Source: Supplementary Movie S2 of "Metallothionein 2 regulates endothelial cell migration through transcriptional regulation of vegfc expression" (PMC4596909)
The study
The authors use zebrafish embryos to test whether Metallothionein 2 (Mt2), a small metal-binding protein, has a role in developmental blood vessel growth. They reduce it with antisense morpholinos (MO) or TALEN mutations and image the vessels.

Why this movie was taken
It is the mt2 knockdown half of a pair; Supplementary Movie S1 shows a control MO embryo over the same period. The embryo is Tg(kdrl:EGFP)s843, so endothelial cells are green, and was injected with mt2 MO at the 1-cell stage. The single-panel view covers the region of the primordial hindbrain channel (PHBC), a head vessel built by endothelial cells from an anterior and a posterior cluster; the lateral dorsal aorta (LDA) also lies here. Nothing is labelled in the frames, and the orientation is not stated. One confocal stack every 15 min, from 17 to 30 hours post-fertilization; 52 frames, no printed clock. Scale bar 30 µm.

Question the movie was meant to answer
How do endothelial cells behave, and how do the vessels in this region develop, in an embryo with reduced Mt2?

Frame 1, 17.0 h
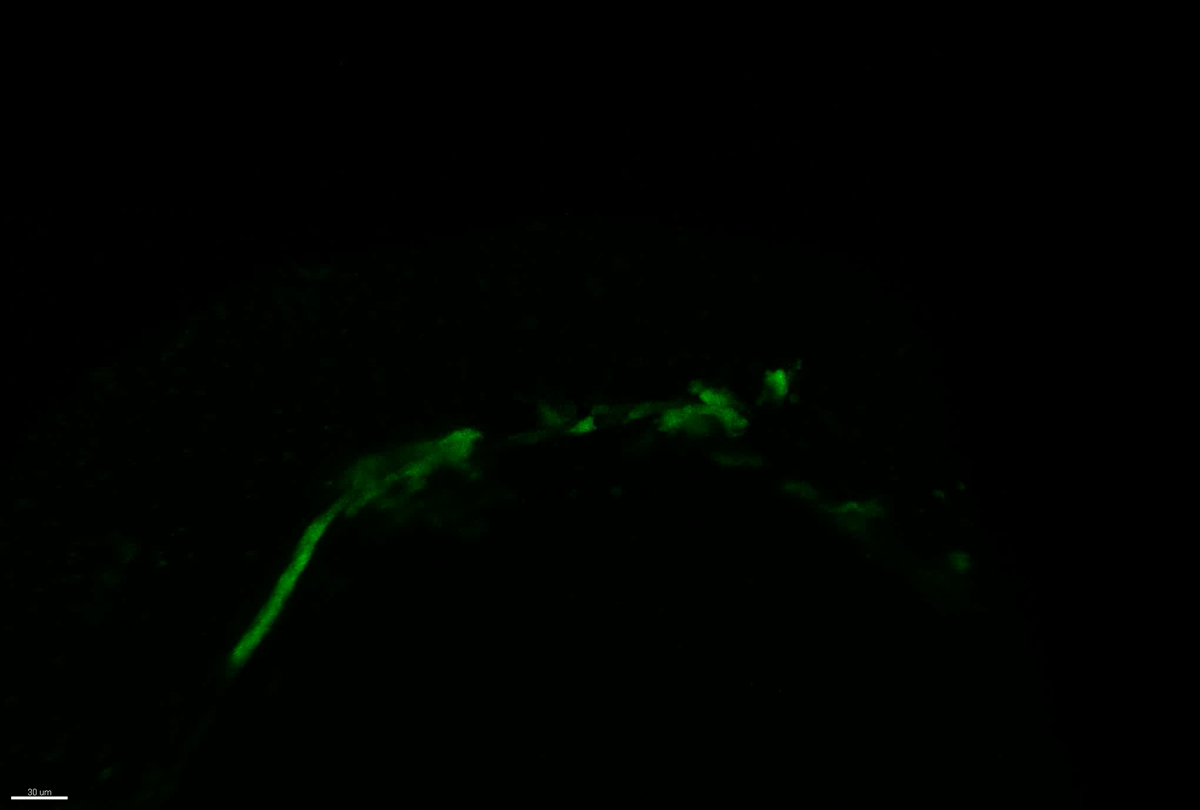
Angioblasts, the endothelial precursors from lateral mesoderm, are assembling the first head vessels. They express kdrl, a VEGF receptor gene, so the kdrl:EGFP reporter marks the cells themselves; it does not show whether a vessel is open or carries blood. In other work the primordial hindbrain channel is built by such cells coalescing (vasculogenesis), and it later supplies cells to the basilar artery and the central arteries of the hindbrain (PMC12293849). Here it needs cells from an anterior and a posterior cluster to spread and meet, while the LDA forms earlier as an arterial route. Mt2 binds zinc and copper, so lowering it could disturb metal-dependent enzymes, redox balance or growth signalling; the experiment asks whether migration, joining or survival suffers.

At 17 h assembly is only partial. Endothelial cells have already aligned into a slender cord about 100 µm long, which widens into a loose cell group. Beyond a faint gap, a thin chain of stretched cells leads to a second compact group, and dimmer, separate cells trail beyond it. The paired control embryo has the same layout, with similar small gaps, where its LDA forms, so this arc is most likely the LDA. The one cell lying apart, beyond the second group, sits where the control's posterior PHBC cells collect. No lumen is resolved, and no Mt2 effect can be judged yet.

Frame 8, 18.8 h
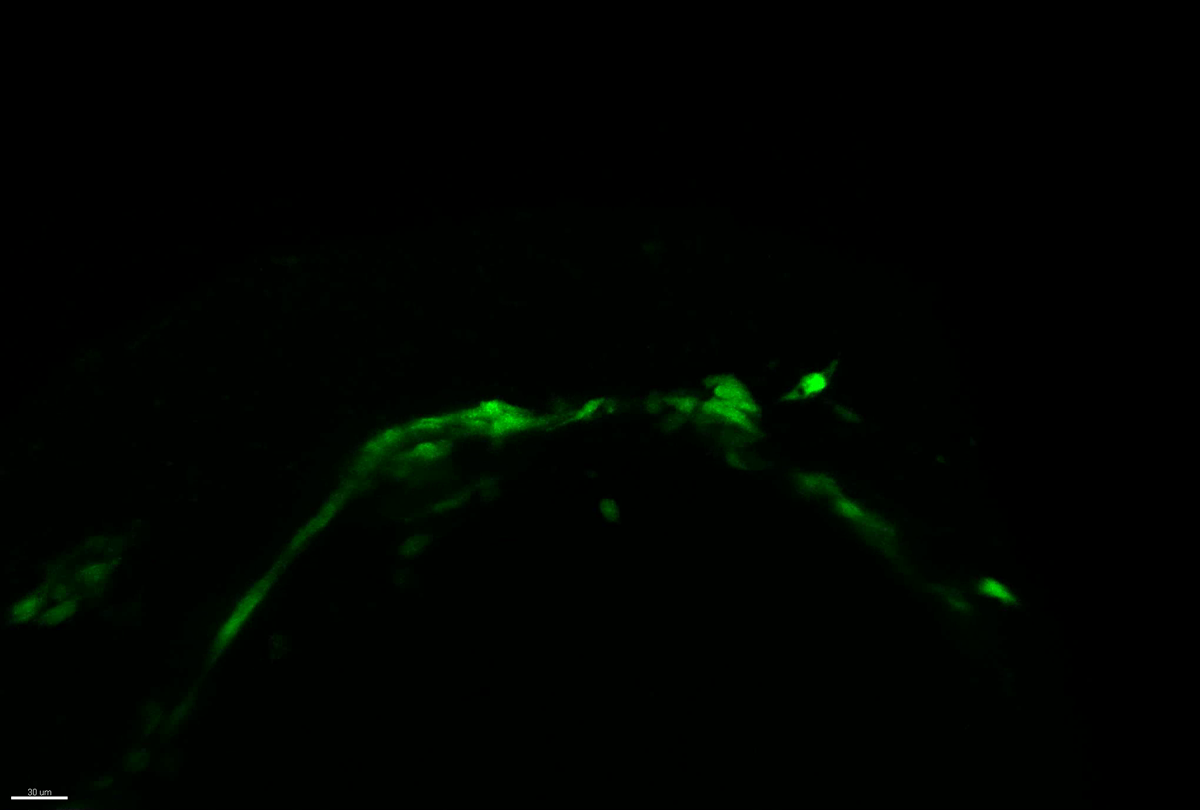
The endothelial cells of the probable LDA are changing from loose groups into a more continuous cord, so reduced Mt2 has not stopped them elongating and associating here. The group at the end of the long cord has narrowed along the arc and extended toward the stretched cell, and thin processes now bridge most of the earlier gap. The weak point has shifted to the other side of that cell, where only dim, sparse signal leads to the second group, which stays clumped. The control LDA still has a thin spot beside its own compact group at this age, so this is not an obvious delay. Contact probably involves filopodia and VE-cadherin junctions, but neither is visible.

The trailing cells beyond the second group have lined up into a clearer strand, though a gap still separates them from it. The isolated cell, the likely start of the posterior PHBC cluster, remains unattached, rounding briefly and then stretching with processes at both ends, as a motile cell would. A new cell group outside the long cord may have migrated into view or raised kdrl expression; it lies where the control's anterior cluster appears, so it probably belongs to the anterior source of PHBC cells. Scattered dim cells also lie beneath the arc.

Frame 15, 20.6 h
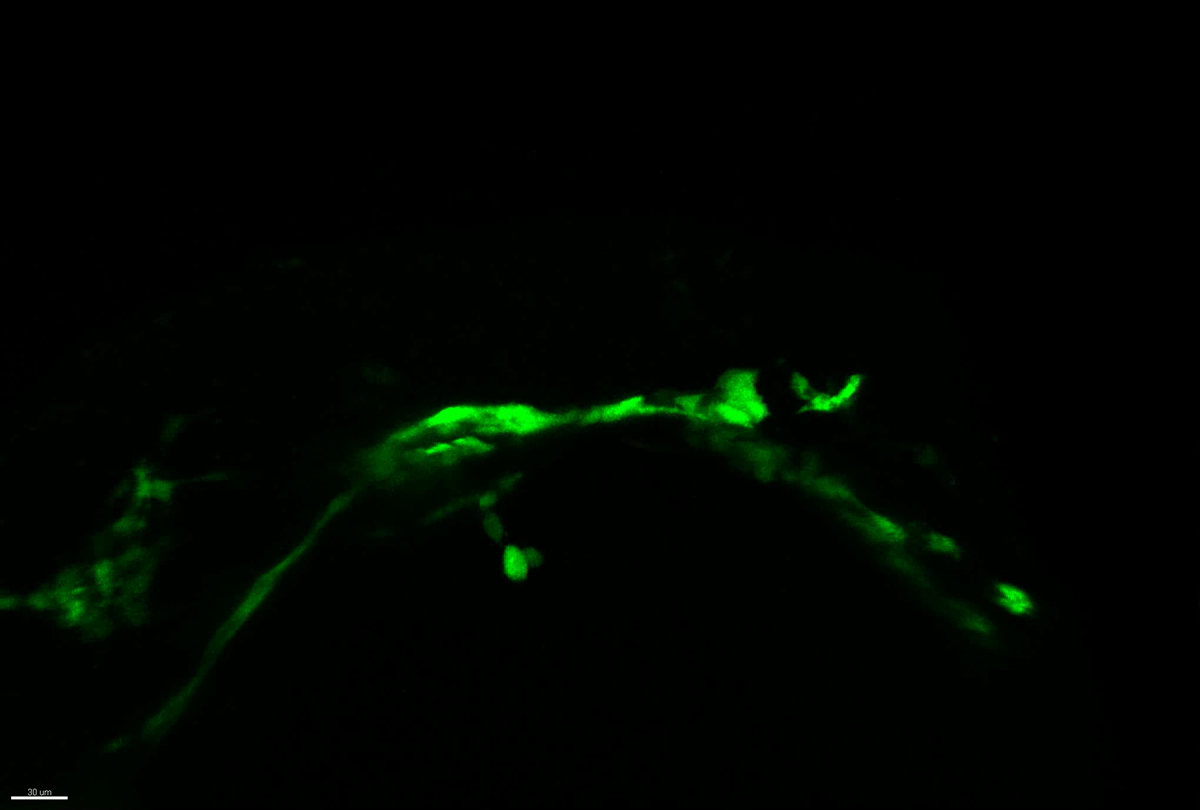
Endothelial cells have closed the main break in the arc, so lowering Mt2 has not prevented the probable LDA from joining. The stretched cell and the second group extend thin processes that overlap by about 19.5 h, and the link then thickens and brightens as cells probably slide along each other. The control's LDA becomes continuous at nearly the same age, about 19 h. The trailing strand also reaches the second group's base by about 20.1 h, though its signal stays dim and patchy. No lumen is evident, and the second group stays clumped, as its counterpart does in the control.

The PHBC itself has barely begun. The unattached cell beyond the second group reshapes into a two-armed crescent, so it probes without leaving its place, and no cells have yet spread above the arc. In the control at this age a dim file of cells already extends above the LDA from the anterior side. Here the anterior group has spread into a loose mesh that only sends a fine process toward the cord, as sprouting cells do.

Beneath the arc, a short chain of cells now extends inward from a dim strand. The lone rounded cell moves slowly until about 20.1 h, then stretches and comes alongside the chain's bright end cell by 20.6 h. Attraction or chance contact could explain this; the overlap does not prove adhesion.

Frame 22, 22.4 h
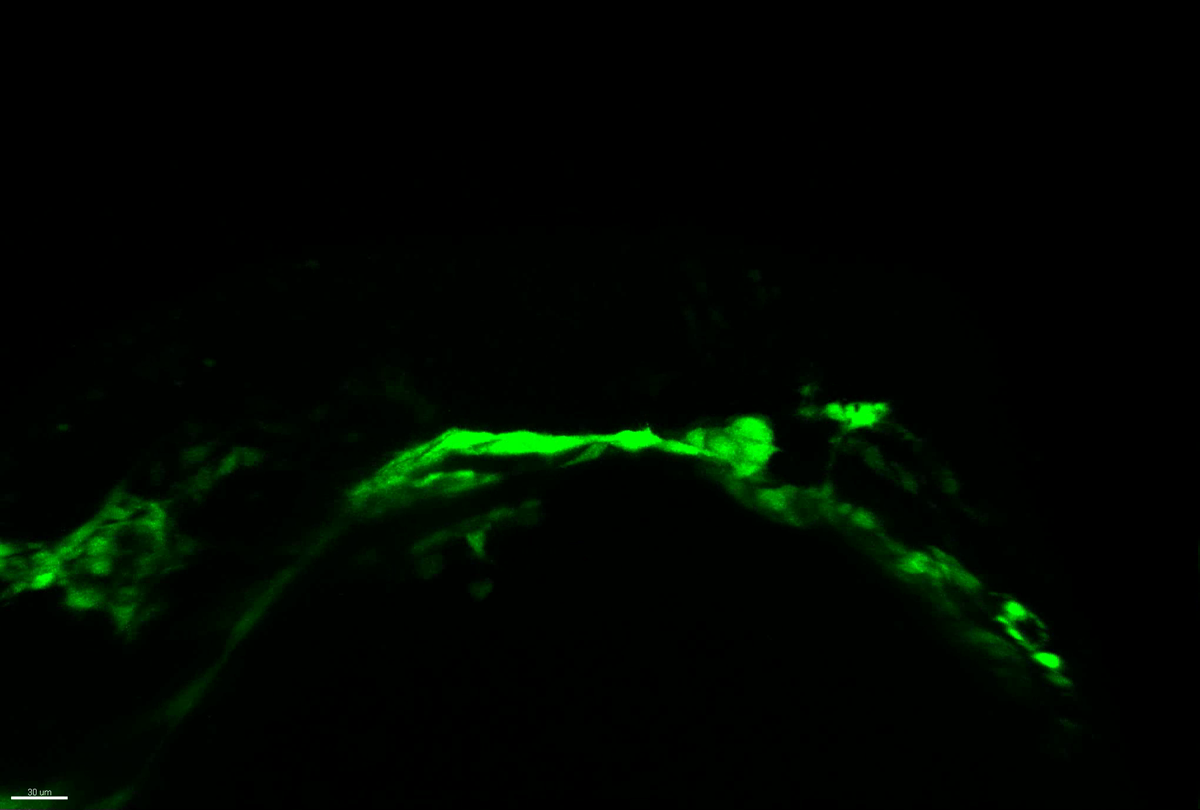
Endothelial cells are now strengthening the joined arc, so in this low-Mt2 embryo the probable LDA persists rather than breaking. The thin span between the first group and the stretched cell fills in by about 21.6 h and becomes a thick, bright cord, probably because cells slide over one another and extend their overlap. The stretched cell also puts out a side process and later fine spikes, so it is still exploring. The trailing strand thickens and brightens, and its compact end cell opens by 21.6 h into a ring around a dark space, which could be an early lumen or just a gap between cells.

The PHBC is where this embryo differs from the control. The mesh on the anterior side extends an arm of dim, separate cells that only reaches the near end of the arc by 22.4 h. On the far side the crescent cell becomes two linked bodies by 21.6 h and sends a thin process down toward the strand, not along the arc toward the anterior cells. Roughly 200 µm separate the two sides, whereas in the control at 22.4 h the two PHBC arms are only about 60 µm apart.

Beneath the arc, the rounded cells dim and separate, so their contact was not lasting. They may be leaving the imaged depth, dying, or losing kdrl reporter as non-endothelial (perhaps myeloid) cells.

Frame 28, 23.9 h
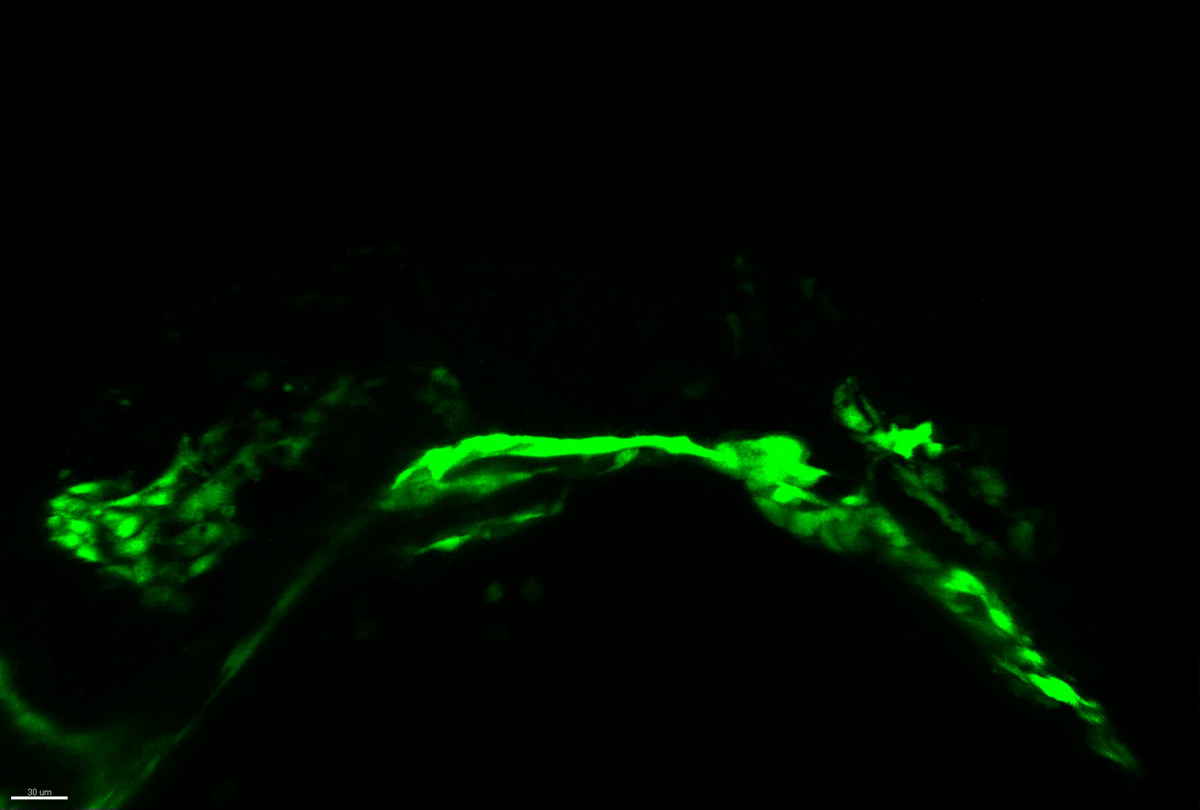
Endothelial cells are consolidating the arc into a continuous cord, so with Mt2 lowered the probable LDA is maintained. The trailing strand changes most: its cells brighten, stretch along its axis and overlap end to end, and its tip reaches farther out, although embryo drift accounts for part of that shift. The ring noted at 22.4 h narrows to a slit within 15 min and is gone by about 23.6 h, so it was probably a gap between moving cells rather than a stable lumen. The second group stays rounded until about 23.4 h, then becomes angular and sends spikes toward the strand.

The PHBC cells are not closing their gap. The anterior arm becomes a faint, continuous loop whose tip lies just above the near end of the arc, while the posterior pair stays beyond the second group. Its process links to the strand at 22.6–22.9 h, then fades, which suggests a tentative contact, and a fine new strand forms beside it, leading away from the anterior cells. Nearly 200 µm of space above the arc holds no bright cells, whereas the control's two arms are within about 25 µm by 23.9 h. Slow or misdirected migration could explain this, as could too few cells.

Beneath the arc, the short chain straightens into a slender cord parallel to the main one, with a faint bridge toward it by 23.9 h. The mesh cells pack more densely at one end.

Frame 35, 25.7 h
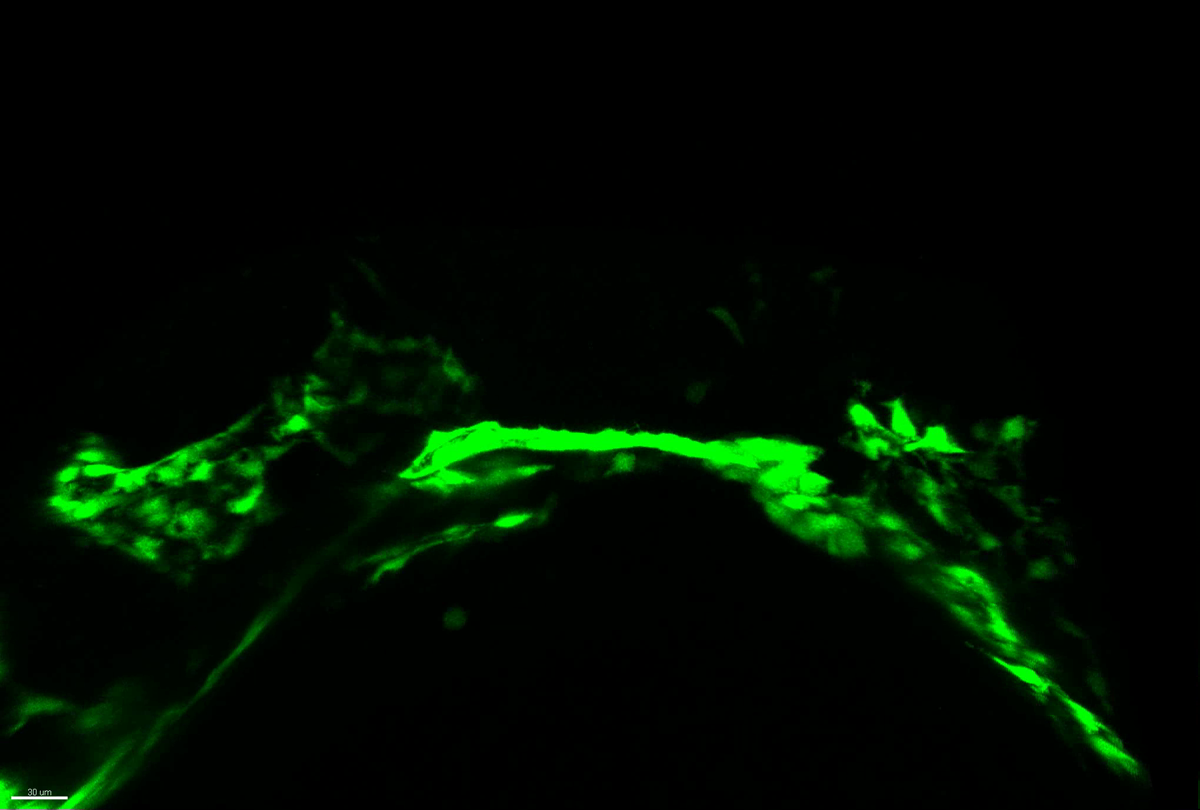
The two PHBC sources stay apart while the arc keeps its joined form, so with Mt2 lowered the failure lies in spreading above the arc and not in all endothelial assembly. The anterior arm brightens at a node and, from about 25.2 h, opens into a faint broad loop above the near end of the arc; its leading edge has advanced less than 10 µm since 23.9 h. The posterior crescent pair breaks up into several angular, spiky cells that project outward but do not move along the arc, and the space between the two sides remains about 195 µm. In the control the arms are joined by about 25 h.

In the mesh, cells along the edge facing away from the arc stretch into a taut strand, and others come to border small dark spaces that could be gaps, unlabelled cells or early lumens. On the posterior side, dim neighbours spread into a net alongside the trailing strand, whose own cells stretch further and overlap more continuously. The second group stays bulky, as it does in the control.

Beneath the arc, the slender cord extends its outer end into a fork, but its faint bridge to the main cord is lost. Although circulation normally starts around now, no continuous lumen is resolved, and this reporter cannot show flow.

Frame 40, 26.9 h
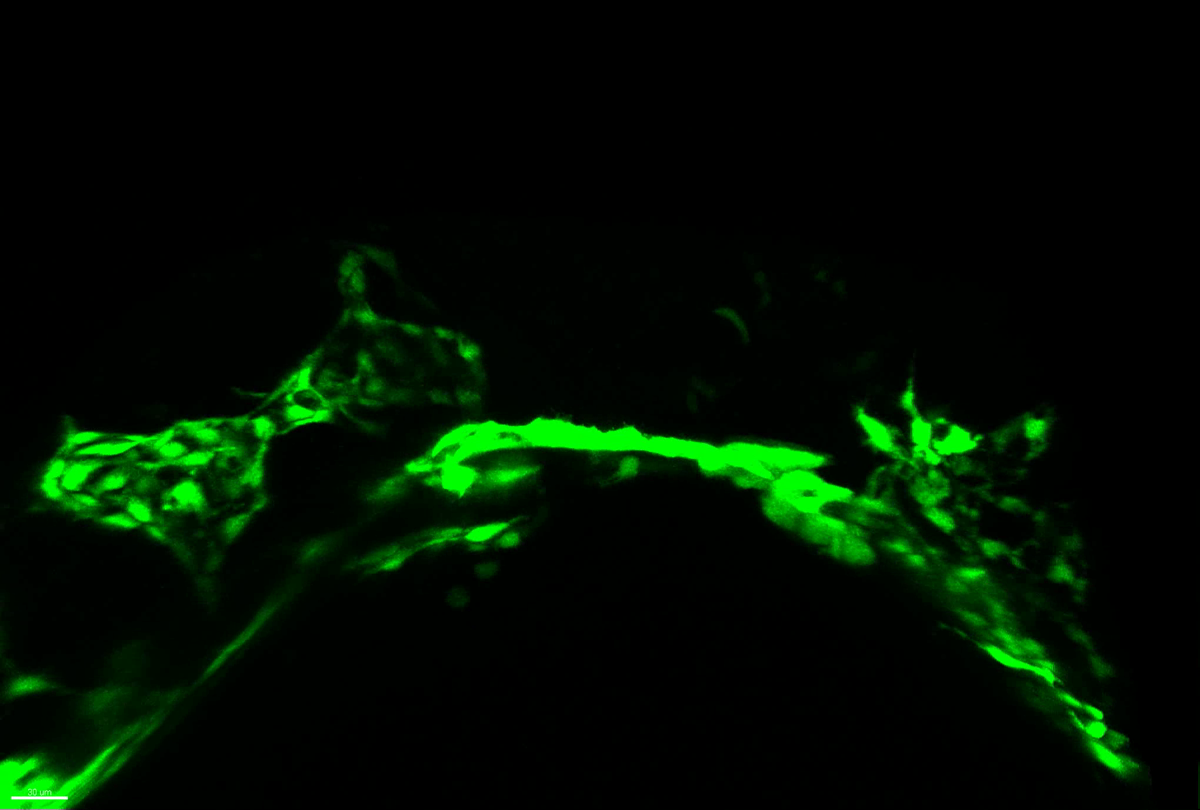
Endothelial cells in the anterior mesh and arm are organising into a bordered plexus instead of a channel, so low Mt2 still permits shape change and sprouting here. Cells along its edges stretch and align, and the side facing the arc draws into smooth concave borders by 26.4 h, probably under junctional and actomyosin tension. The node brightens, then opens into a ring around a dark space by 26.9 h. The faint loop fills in as a broad sheet and grows a stalk away from the arc, in the position of a branch that the control also has, probably the future middle cerebral vein. These openings could become lumens or remain tissue gaps. One mesh cell keeps a small round hole throughout, perhaps a vacuole.

The sheet's blunt front hardly advances along the arc. On the posterior side the spiky cells send a longer spike away from the arc, as sprouting cells do, yet the group does not leave its place, so about 195 µm of the PHBC route remains empty of bright cells. The second group opens a slit from about 26.2 h but remains bulky.

The trailing strand is less uniform than at 25.7 h: its middle dims and its outer cells round into beads by 26.7 h, through rearrangement, division or retraction. Beneath the arc, a dim round cell appears beside the cord's inner end and moves away, possibly detached from it or newly in focus.

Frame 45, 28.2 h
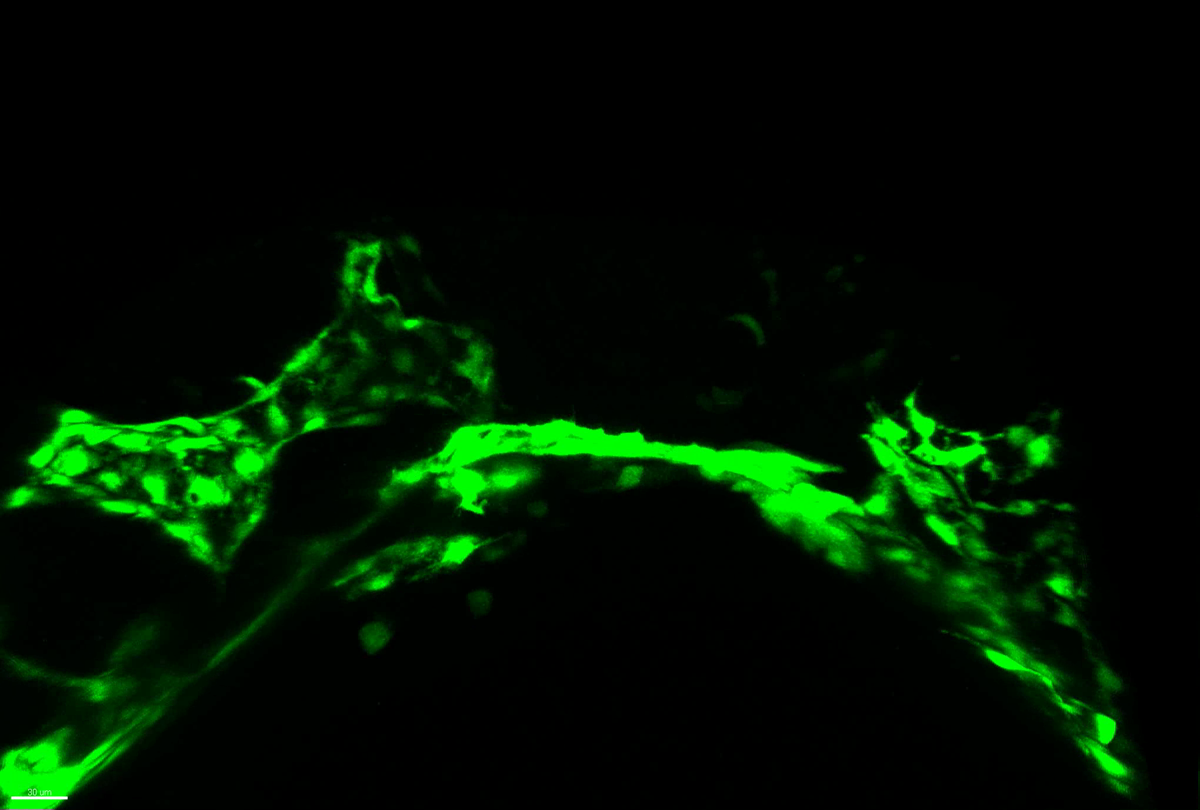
Endothelial cells are turning the anterior mesh into a wall-bordered sac, so with Mt2 lowered they still rearrange collectively, but they do not extend the PHBC. Edge cells stretch into brighter, smoother borders, while rounder cells remain inside. The node's ring closes by about 27.5 h, so it was probably a transient gap. From 28.0 h the neck widens into a dim space between two cell-lined edges, and the stalk gains two walls. This could be a lumen forming, but enclosure is unproven.

The sheet beyond the stalk keeps a blunt front, and the posterior spiky cells retract their long spike and branch into a net in place, so about 190 µm still separates them. The second group's slit closes by 27.5 h, and the group extends a corner toward the spiky cells. Fine dark streaks along the arc may be slit-like lumens or cell borders. A cell below its end sends out a process that has not joined the cord beneath.

A bright rounded cell at the inner end of the cord beneath elongates away from it at 27.2 h and lies free by 27.5 h. It then travels roughly 50 µm by 28.2 h, about 70 µm/h, while its signal falls by about half. Such speed without attachment suits a migrating myeloid cell more than vessel assembly; in other work myeloid precursors from the anterior mesoderm scatter singly over the yolk (PMC3281886).

